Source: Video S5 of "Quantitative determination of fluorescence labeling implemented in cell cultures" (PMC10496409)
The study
The authors develop a way to measure what fraction of a target molecule carries a fluorescent dye, using two labelling reactions in sequence. They test it on the membrane receptor TrkA, carrying a short S6 tag to which the enzyme Sfp attaches dyes from CoA-dye conjugates, in cultured human SH-SY5Y cells.

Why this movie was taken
It is an example of two-colour labelling, with Atto 565 and Atto 488 mixed in one reaction (100 nM and 200 nM, with 20 µM Sfp, 5 min). This file shows only the Atto 488 channel of a living transfected cell, in greyscale, by TIRF microscopy, which lights up the membrane next to the glass. Bright spots are Atto 488 signal: dye on receptors, or dye stuck nonspecifically to glass or cells. Yellow overlays are the cell contour and the trajectories reconstructed by TrackMate software. 100 frames; the methods give a typical frame time of 56 ms, and no clock is printed. Scale bar 5 µm.

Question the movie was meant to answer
Can individual Atto 488 spots be detected and followed over time in a cell labelled with both dyes, and how do they move?

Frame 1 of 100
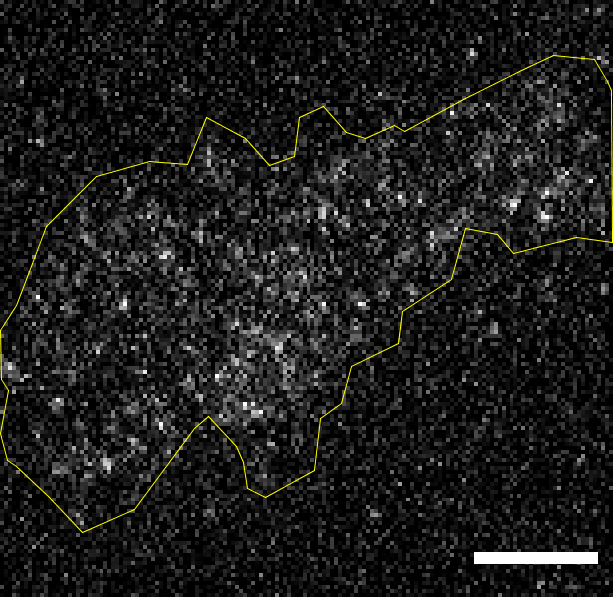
The basal membrane of a living SH-SY5Y neuroblastoma cell carries S6-tagged TrkA, a single-pass receptor tyrosine kinase for nerve growth factor (NGF). In other work, TrkA diffuses laterally in the membrane, and NGF binding activates receptor dimers, slows them and promotes their internalization. No NGF addition is described here. Sfp transfers a dye-bearing phosphopantetheine arm from CoA onto a serine in the tag, which faces outward, so labelling should favour receptors at the surface. Each tag accepts one arm, so Atto 565 and Atto 488 compete for it, and this channel reports only the receptors that took Atto 488. The movie tests whether those can be detected and followed as they move.

At the start, Atto 488 spots are scattered over the adherent membrane, in both the broad cell body and the arm that runs out of view. They are denser inside the contour than on bare glass, as expected if many mark receptors. The sparse spots outside are probably dye stuck to glass, and similar dye may lie beneath the cell. A diffuse, uneven glow could come from autofluorescence, closer membrane contact or receptors moving too fast to resolve. Many specks are near noise level, and no trajectories are drawn yet, so mobility remains unknown.

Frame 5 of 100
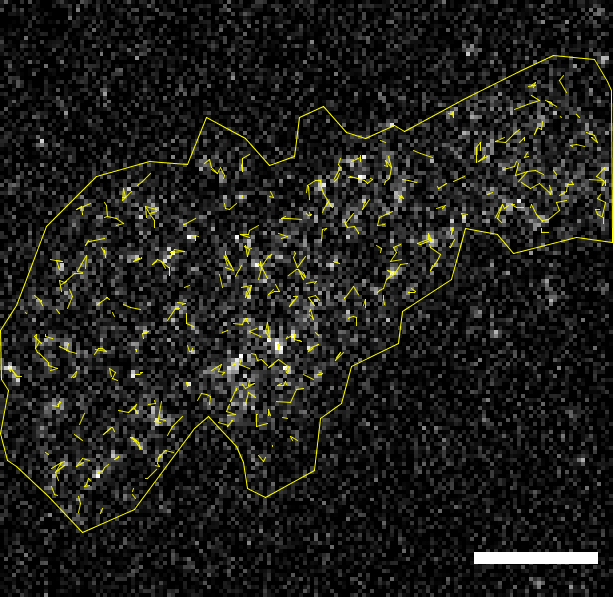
Labelled TrkA appears to be moving sideways within the basal membrane, as expected for a single-pass receptor carried by lipid flow and thermal collisions. Over about 0.2 s at the typical frame time, short paths build up across the cell body and arm, many turning sharply or doubling back with no common direction. That fits diffusion better than directed transport, though four steps cannot separate free from confined motion.

Many drawn steps span a few tenths of a micrometre, which would imply roughly 0.1 to 1 µm²/s. This is probably an overestimate, because crowded, dim spots invite localization error and false links between neighbours. Some paths stop growing after a step or two, through lost detection, bleaching or blinking.

A few spots barely move, including one at the cell's far edge and one in the central body; these could be trapped or clustered receptors, or stuck dye. Tracks are drawn only inside the contour, so their absence on the glass says nothing about mobility there.

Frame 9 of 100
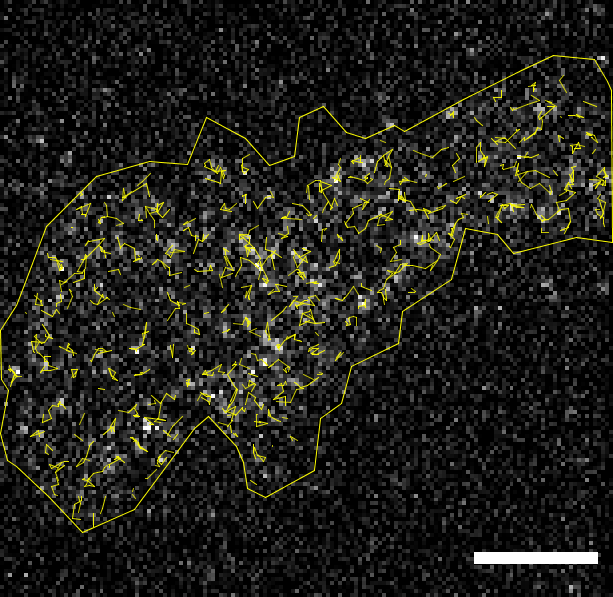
TrkA continues to wander laterally in the basal membrane, and its mobility looks mixed. By about 0.45 s, some paths reach a micrometre or more while still turning irregularly, as expected of receptors diffusing in the lipid bilayer. The labelled spot in the central body instead stays within a few tenths of a micrometre throughout this interval, dimming at the end, and the one at the far edge also keeps a compact path. Their persistence strengthens the case for a slow or immobile population, which could be receptors held by the cortical cytoskeleton, clustered, or in endocytic pits, but stuck dye fits equally well.

Many earlier paths have not lengthened while new ones start nearby, so the denser web is accumulated history, not more receptors. Beside the notch in the lower edge, a bright patch appears in the last two frames; a chance meeting of receptors or a vesicle nearing the membrane are guesses. The cell shows no net receptor drift.

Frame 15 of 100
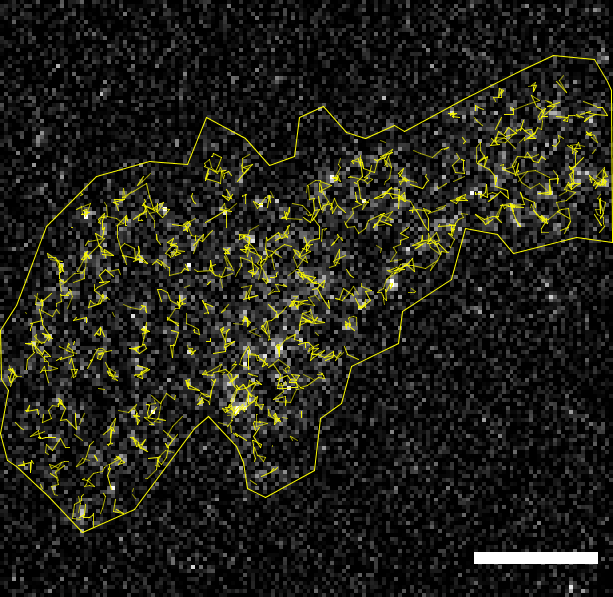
TrkA keeps diffusing in the basal membrane, and the slow and mobile behaviours persist side by side to about 0.8 s. Paths that grow still turn irregularly, with no shared direction in body or arm. A path near the upper edge of the body gains roughly a micrometre or more within a few frames, so it may be a fast receptor or a false link between neighbours.

In the central body, a spot above the notch returns at nearly the same place in most of these frames, consistent with a held receptor or stuck dye whose detection flickers. On bare glass below the arm, a patch also recurs in place. No cell lies there, so dye adsorbed to glass can imitate an immobile receptor.

The bright patch beside the notch largely fades within one frame, so a brief overlap or noise now seems likelier than a docking vesicle. Across the notch, compact tracks crowd into a recurrently bright area; whether receptors cluster there or the membrane simply lies closer to the glass is unresolved.

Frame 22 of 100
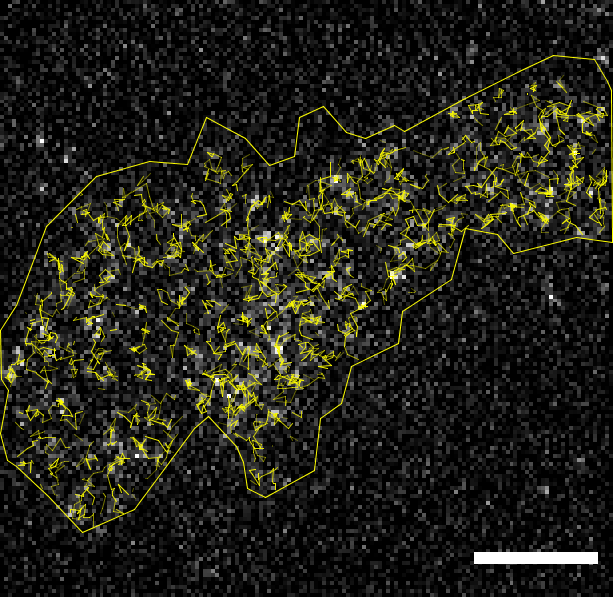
TrkA continues its mixed mobility to about 1.2 s, with irregular paths across body and arm and no common direction. The clearest evidence for a held molecule is a bright Atto 488 spot in the central body, alight in essentially every frame since the start. It typically shifts by only about 0.1 µm, little more than the apparent jitter of dye on glass, while free diffusion at even 0.1 µm²/s would have carried it about 0.7 µm. The spot above the notch is held too, within roughly 0.2 µm. Receptors tethered to the cortex, or small clusters in endocytic pits, would behave this way. So would stuck dye: on bare glass below the arm, a patch is again in the same place.

Just inside the notch, the bright area flares, dims and flares again before weakening by the end, without steady growth. Receptors passing through, blinking or noise explain this better than progressive clustering.

Some older paths now look fainter, so the web probably weights recent movement rather than simply accumulating, as I suggested earlier.

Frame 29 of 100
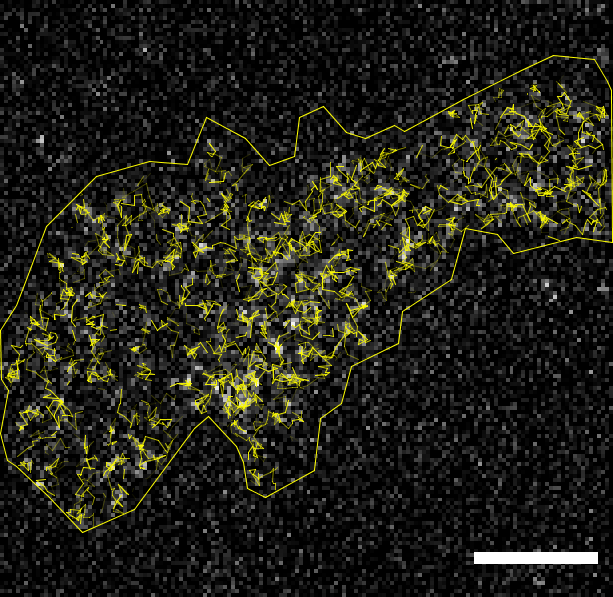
TrkA keeps diffusing sideways in the membrane to about 1.6 s, and the mobile and held behaviours still coexist. New irregular paths fill part of the arm that was sparsely tracked before, again without a common direction. Above the notch, the held spot has recurred within about 0.2 µm in most frames since the start, by which time free diffusion at 0.1 µm²/s would typically have carried it about 0.8 µm. The brighter spot in the central body is steadier still. That strengthens confinement, but dye on bare glass below the arm also holds its place, so stuck dye remains possible.

Just inside the notch, short paths overlap ever more densely while the signal flickers without steady growth. Receptors may linger there, though frequent detection or mislinking in a bright, crowded area would look similar. The body's interior nearer the far edge stays dim and sparsely tracked; the membrane there probably lies farther from the glass or holds fewer labelled receptors.

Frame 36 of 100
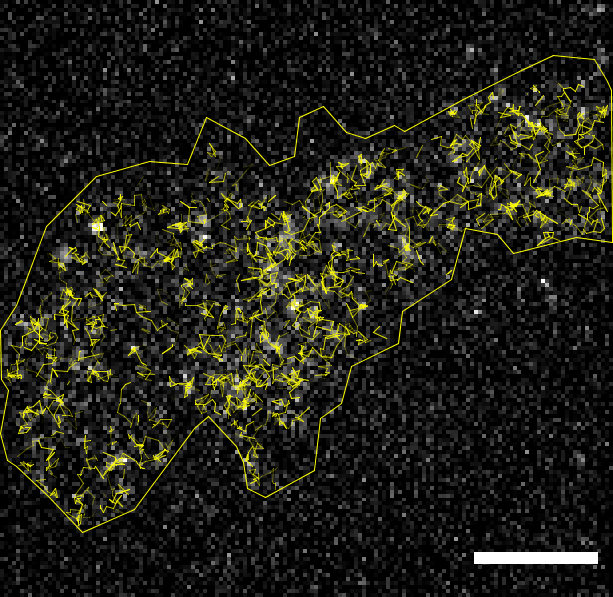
TrkA still shows both mobile and held behaviour to about 2 s, and some labelled spots now appear to pause at new sites. Near the upper edge of the body, away from the arm, an Atto 488 spot emerges within the first frames, then brightens and stays within roughly 0.2 µm for about 0.3 s. A receptor slowing down would concentrate its light into fewer pixels; a second receptor joining it, the membrane approaching the glass, or a dye recovering from blinking would also brighten it. Free diffusion at 0.1 µm²/s would typically cover about 0.3 µm in that time, so confinement is only suggested.

At the base of the arm, another spot flares and then fades almost in place, as a blinking or bleaching dye, or a departing receptor, would. The spot above the notch is still there and has not weakened, so whatever holds it, or stuck dye, has now lasted about 2 s. Just inside the notch, the signal flares once more and then declines, which again argues against steady clustering.

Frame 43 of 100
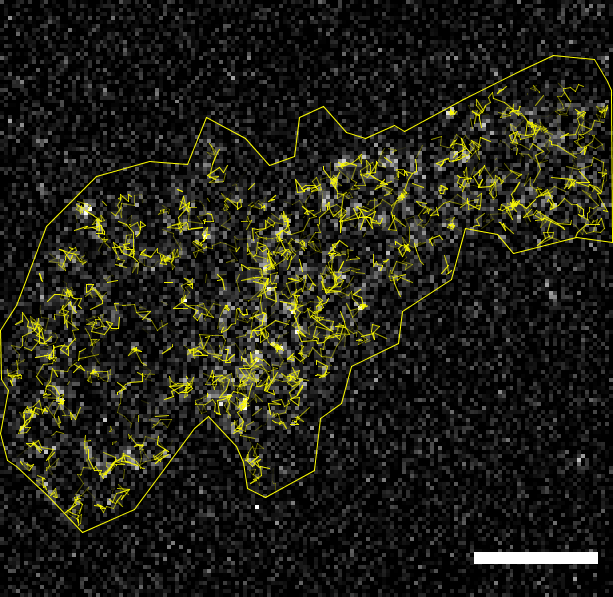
TrkA continues its mixed mobility to about 2.4 s, and the pause I suggested near the upper edge of the body now looks short-lived. The labelled spot there stays put for a few more frames while fading. A bright spot then appears roughly 0.9 µm closer to the edge in the last two frames. A receptor escaping a temporary trap could do this, for instance a weak cytoskeletal tether, but a compact path already lay at the new site, so a second receptor is equally plausible.

Other labels hold their place far longer. In the central body one has stayed put since the start, and near the lower edge toward the arm another has done so for about 2 s; each typically shifts by about 0.1 µm, where free diffusion at 0.1 µm²/s would give nearly 1 µm. They could be restrained receptors or stuck dye. On bare glass below the arm, the signal comes from two fixed spots about half a micrometre apart, both seen in most frames, so adsorbed dye stays put for at least as long.

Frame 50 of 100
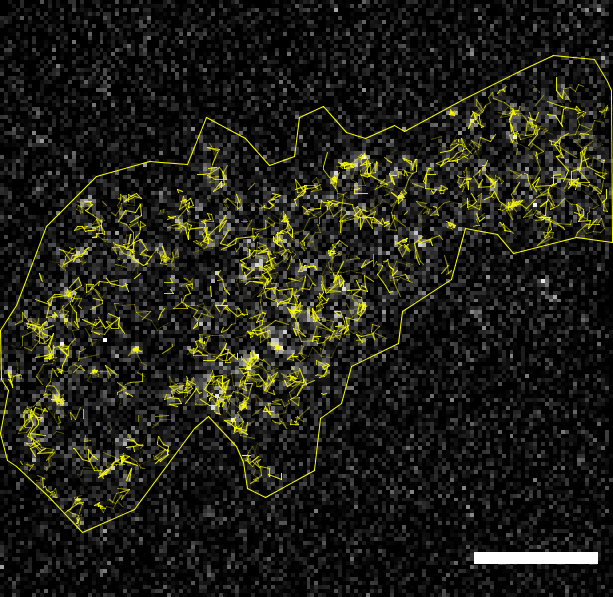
TrkA keeps its mixed mobility to about 2.7 s, and the clearest held label is still the one in the central body. There, the Atto 488 spot brightens by about half partway through but stays where it has been since the start. Free diffusion at 0.1 µm²/s would by now have carried it about 1 µm, so it is firmly held, as for a receptor tethered to the cortex or in an endocytic pit, and stuck dye fits equally well. The brightening could be a second label arriving or a change in the dye's own brightness.

Near the upper edge of the body, the spot I suggested might have escaped a trap fades almost at once, so a brief blink or a passing receptor is as likely. On bare glass below the arm, both adsorbed dyes keep their places, each flickering in brightness. Elsewhere, irregular paths still share no direction.

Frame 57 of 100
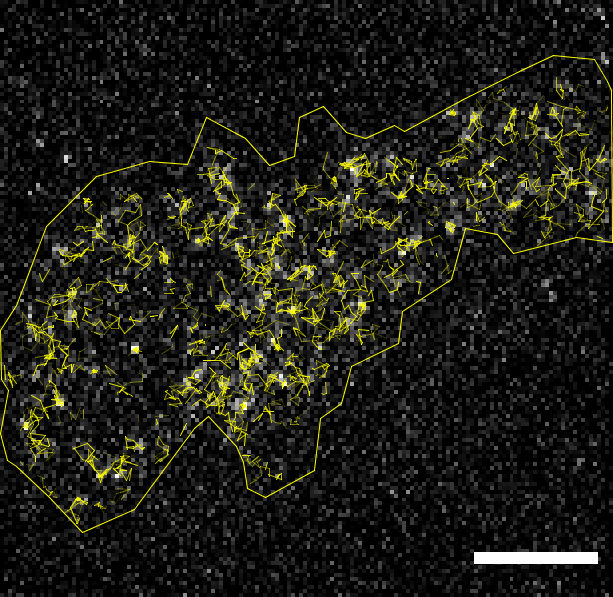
TrkA keeps its mixed mobility to about 3.1 s, and the held Atto 488 spot in the central body begins to go out. It stays bright in place for most of this interval and weakens at the very end without a visible departure. It has then lasted about 3 s, when free diffusion at 0.1 µm²/s would typically have carried it about 1.1 µm. Holding by the cortex or an endocytic pit would fit, but so would stuck dye. Fading in place suggests blinking or bleaching; release into fast diffusion or inward movement out of the illuminated layer cannot be excluded.

In the dim region toward the far edge, another labelled spot brightens at the end at a compact site where a weaker spot has recurred since the first frames. It is a second held label with few neighbours, but on bare glass above the far end of the body a patch has recurred in place just as long. Elsewhere, paths still turn irregularly, with no shared direction.

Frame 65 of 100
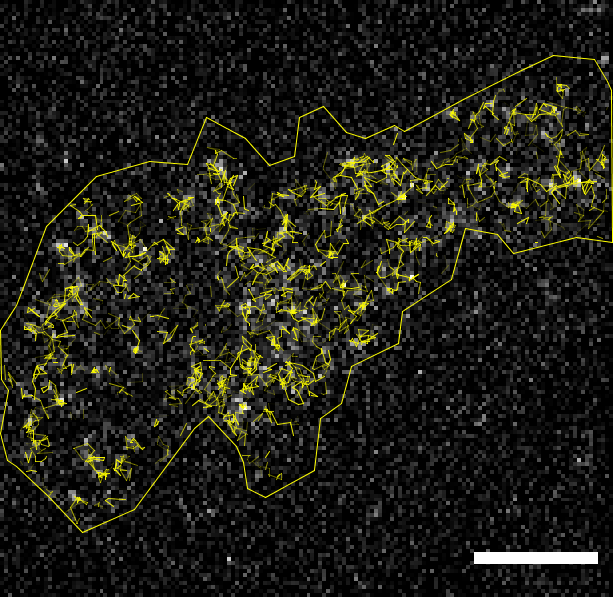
TrkA keeps its mixed mobility to about 3.6 s, and the area just inside the notch shows a held Atto 488 spot at its brightest so far. Although its brightness fluctuates, the label has been found there in most frames since the start, typically shifting by about 0.1 µm when free diffusion at 0.1 µm²/s would have covered about 1.2 µm. Holding by the cortex or an endocytic pit is possible, as is stuck dye, and brightening without sustained growth still argues against progressive clustering.

In the dim region toward the far edge, the held spot stays lit at its compact site, even as a path is drawn away from it by most of a micrometre. The label has not left, so that path is probably a link to a passing receptor. The glass patch above this end also stays in place, so stuck dye remains an alternative. In the central body, the long-held spot dims further within a few frames.

At the base of the arm, a nearly straight stretch of about 1.5 µm appears within two frames, starting from another spot that stays put. It implies several µm²/s, implausibly fast for a membrane receptor, so it is probably a false link.

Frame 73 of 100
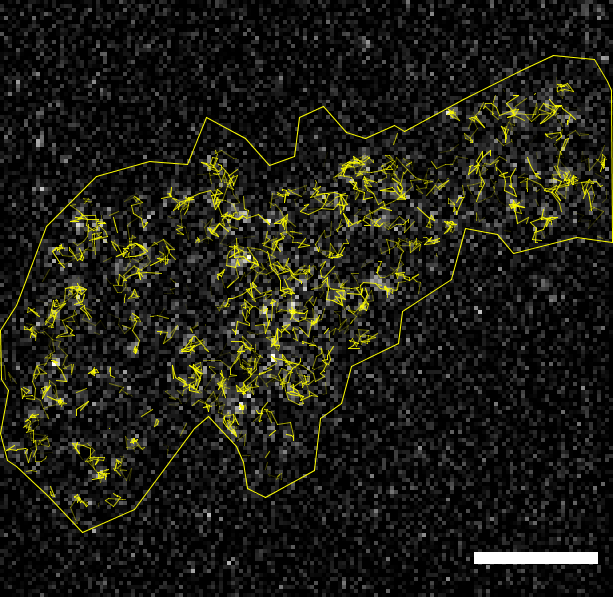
TrkA keeps its mixed mobility to about 4.1 s, but the central body shows how hard one molecule is to follow there. Several Atto 488 spots within about 2 µm of one another flare in turn. The brightest toward the end stays at one site for about 0.2 s, where a spot has recurred for about 2 s, so it is probably a held label. A fainter one nearby shifts by roughly half a micrometre or less, as a diffusing receptor could. Because neighbours are alight in the same frames, successive flares cannot safely be joined into one path.

Just inside the notch, the labelled spot is still in the same place after about 4 s, when free diffusion at 0.1 µm²/s would typically cover 1.3 µm. Near the lower edge toward the arm, another has kept its compact site almost as long. Tethering to the cortex, an endocytic pit or stuck dye remain possible; neither site brightens steadily, so progressive receptor clustering is still unsupported.

The straight stretch at the arm's base has faded but can still be made out, which supports reading the web as weighted toward recent movement.

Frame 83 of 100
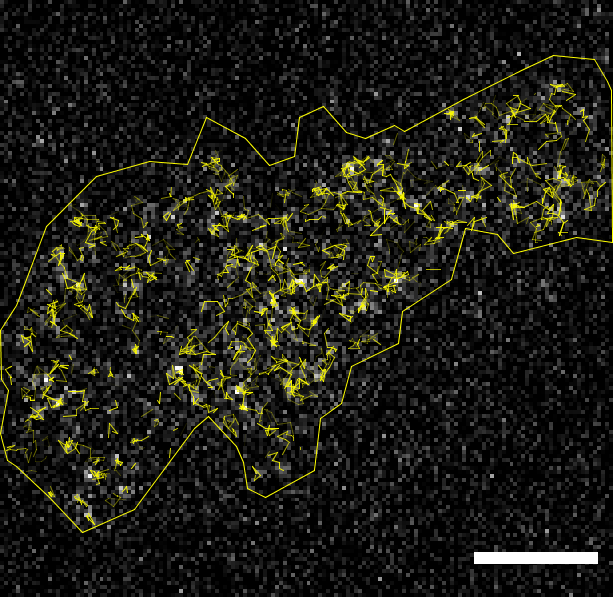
TrkA keeps its mixed mobility to about 4.6 s, and a probable wandering receptor appears near the far edge of the body. There, an Atto 488 spot brightens, shifts by roughly half a micrometre within about 0.1 s, then fades over the next few frames. If it is one molecule, this implies roughly 0.7 µm²/s, compatible with free diffusion in the bilayer. Its broad, noisy outline makes that uncertain, and two receptors overlapping briefly would look similar.

Just inside the notch, the label first seen at the start still recurs at the same site, going dark for about one frame and then returning. Free diffusion at 0.1 µm²/s would typically have covered about 1.4 µm by now, so a held receptor or stuck dye is favoured over a passing one. At the end, the brightest signal there lies about 0.8 µm farther into the body, but the held spot is alight in the same frames, so this is a second label and not the first one released. Elsewhere, irregular paths still show no common direction.

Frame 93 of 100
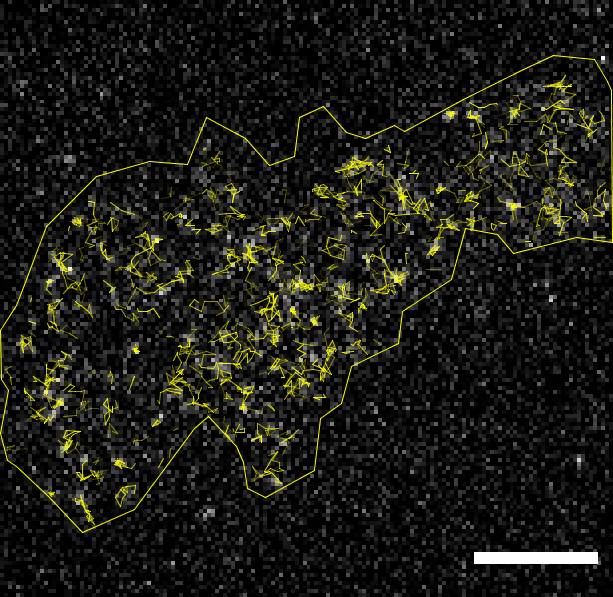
TrkA keeps its mixed mobility to about 5.2 s, and the clearest held label now lies in the dim region toward the far edge. Atto 488 has recurred there since the first frames, typically shifting by less than 0.1 µm, which is no more than dye on bare glass appears to jitter. Free diffusion at 0.1 µm²/s would have covered about 1.4 µm. With few neighbours to confuse linking, this is good evidence for an immobile label, either a receptor tethered to the cortex or held in an endocytic pit, or stuck dye.

Just inside the notch, the second bright spot fades over about 0.2 s while the held one remains. Nearby signal then flickers without steady growth. In the far-side interior, a path spanning about 2 µm builds within a few frames, probably through false links, since one receptor would have to diffuse unusually fast. New irregular paths elsewhere still share no direction.

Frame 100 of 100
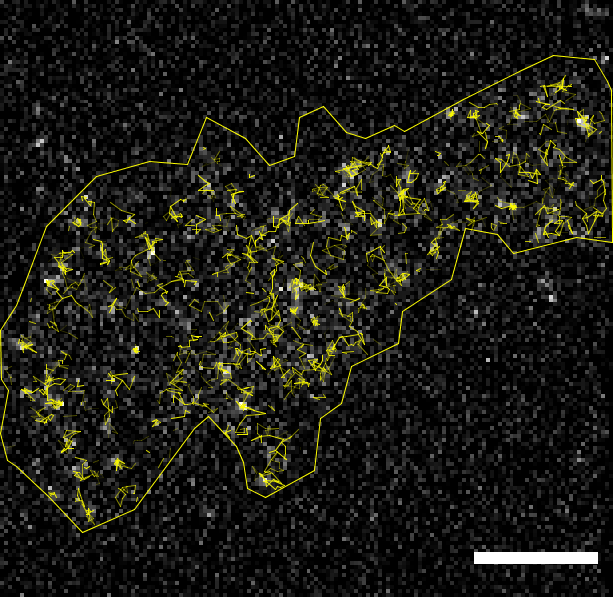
TrkA keeps its mixed mobility to the end, at about 5.5 s, and the central body shows a clear pause. An Atto 488 spot brightens there and stays within roughly 0.2 µm for about 0.3 s, then weakens and stretches in the last frame. Free diffusion at 0.1 µm²/s would typically cover just over 0.3 µm, so brief confinement by the cortex or an endocytic pit is only suggested. Bleaching, blinking or release could explain the fading.

In the dim region toward the far edge, the isolated label is still at its site, so it has been held for essentially the whole recording. Just inside the notch, one spot flares and dims while a neighbour holds its place, again without steady clustering. Near the lower edge toward the arm, a label held almost from the start has gone dark. On bare glass below the arm, both adsorbed dyes remain in place.

The movie shows that individual labels can be followed briefly while moving and for seconds when held. Taken together, the signal under the cell spreads as expected for diffusion at about 0.2 µm²/s, beside a minority that does not spread. Crowding and false links limit single paths, and stuck dye leaves the held receptor fraction uncertain.

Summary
S6-tagged TrkA lies in the basal membrane of a living SH-SY5Y cell, and Sfp has attached Atto 488 to some of its outward-facing tags. Atto 488 spots are several times denser under the cell than on bare glass, so many probably mark receptors. From frame 2 to about 5.5 s, irregular, turning paths form across body and arm without a common direction. Taken over the whole cell, the signal spreads as expected for receptors diffusing in the bilayer at about 0.2 µm²/s, with no net drift. A minority does not move. About a dozen labels stay at one site for most of the recording, including one just inside the notch and one toward the far edge; a bright one in the central body lasts about 3 s and then fades over a few frames. These may be receptors held by the cortex or in endocytic pits, but dye on glass holds its place just as long. Spots flare and fade without steady growth, so progressive clustering is not supported. The cell's glow above background falls by about 30%, probably because dyes bleach. No stimulus is described, and I saw no clear internalization.

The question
The movie answers this in large part. Individual Atto 488 spots can be detected from frame 1, and paths are drawn from frame 2 onward. Held labels can be followed for seconds, typically shifting by about 0.1 µm, close to the apparent jitter of dye on glass. Moving labels can be followed only for short stretches, because spots are dim and crowded and some links are probably false (frames 59–60 and 85–91). Without linking spots, the spread of the signal gives about 0.2 µm²/s for the mobile part; roughly a sixth of the signal, weighted toward bright spots, does not spread. On human neurons, TrkA was also mainly Brownian, with slow, medium and fast fractions (PMC8708879). This file shows one channel; in the companion two-colour movie, the Atto 565 signal spreads at nearly the same rate, as expected if both dyes report the same receptor.

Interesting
1. Held labels are about twice as dense under the cell as on bare glass (about 5 against 3 per 100 µm², counting sites lit in at least 70% of frames). One lies at the upper edge of the arm near its base and is seen in nearly every frame. If dye sticks equally beneath the cell, about half of these could be stuck dye and the rest held receptors. Their persistence is certain; the excess rests on 13 and 8 sites, so it is tentative. Testing: image untransfected cells and no-Sfp controls, then clathrin and actin markers with TrkA.

2. Paths are densest from the notch toward the arm, and sparse in the interior toward the far edge, where the glow is also weaker. This pattern is clear. It could reflect closer membrane contact with glass or real receptor enrichment. Testing: image a uniform membrane dye alongside TrkA, or map membrane height by interference microscopy.

3. The web of paths peaks at about frames 25–30 and then thins steadily by about a third, while bright spots under the cell fall by about a quarter. Glow and spots fall together, so bleaching is likely; internalization seems too slow to explain it. Testing: count spots per frame at several laser powers and with gaps between exposures.

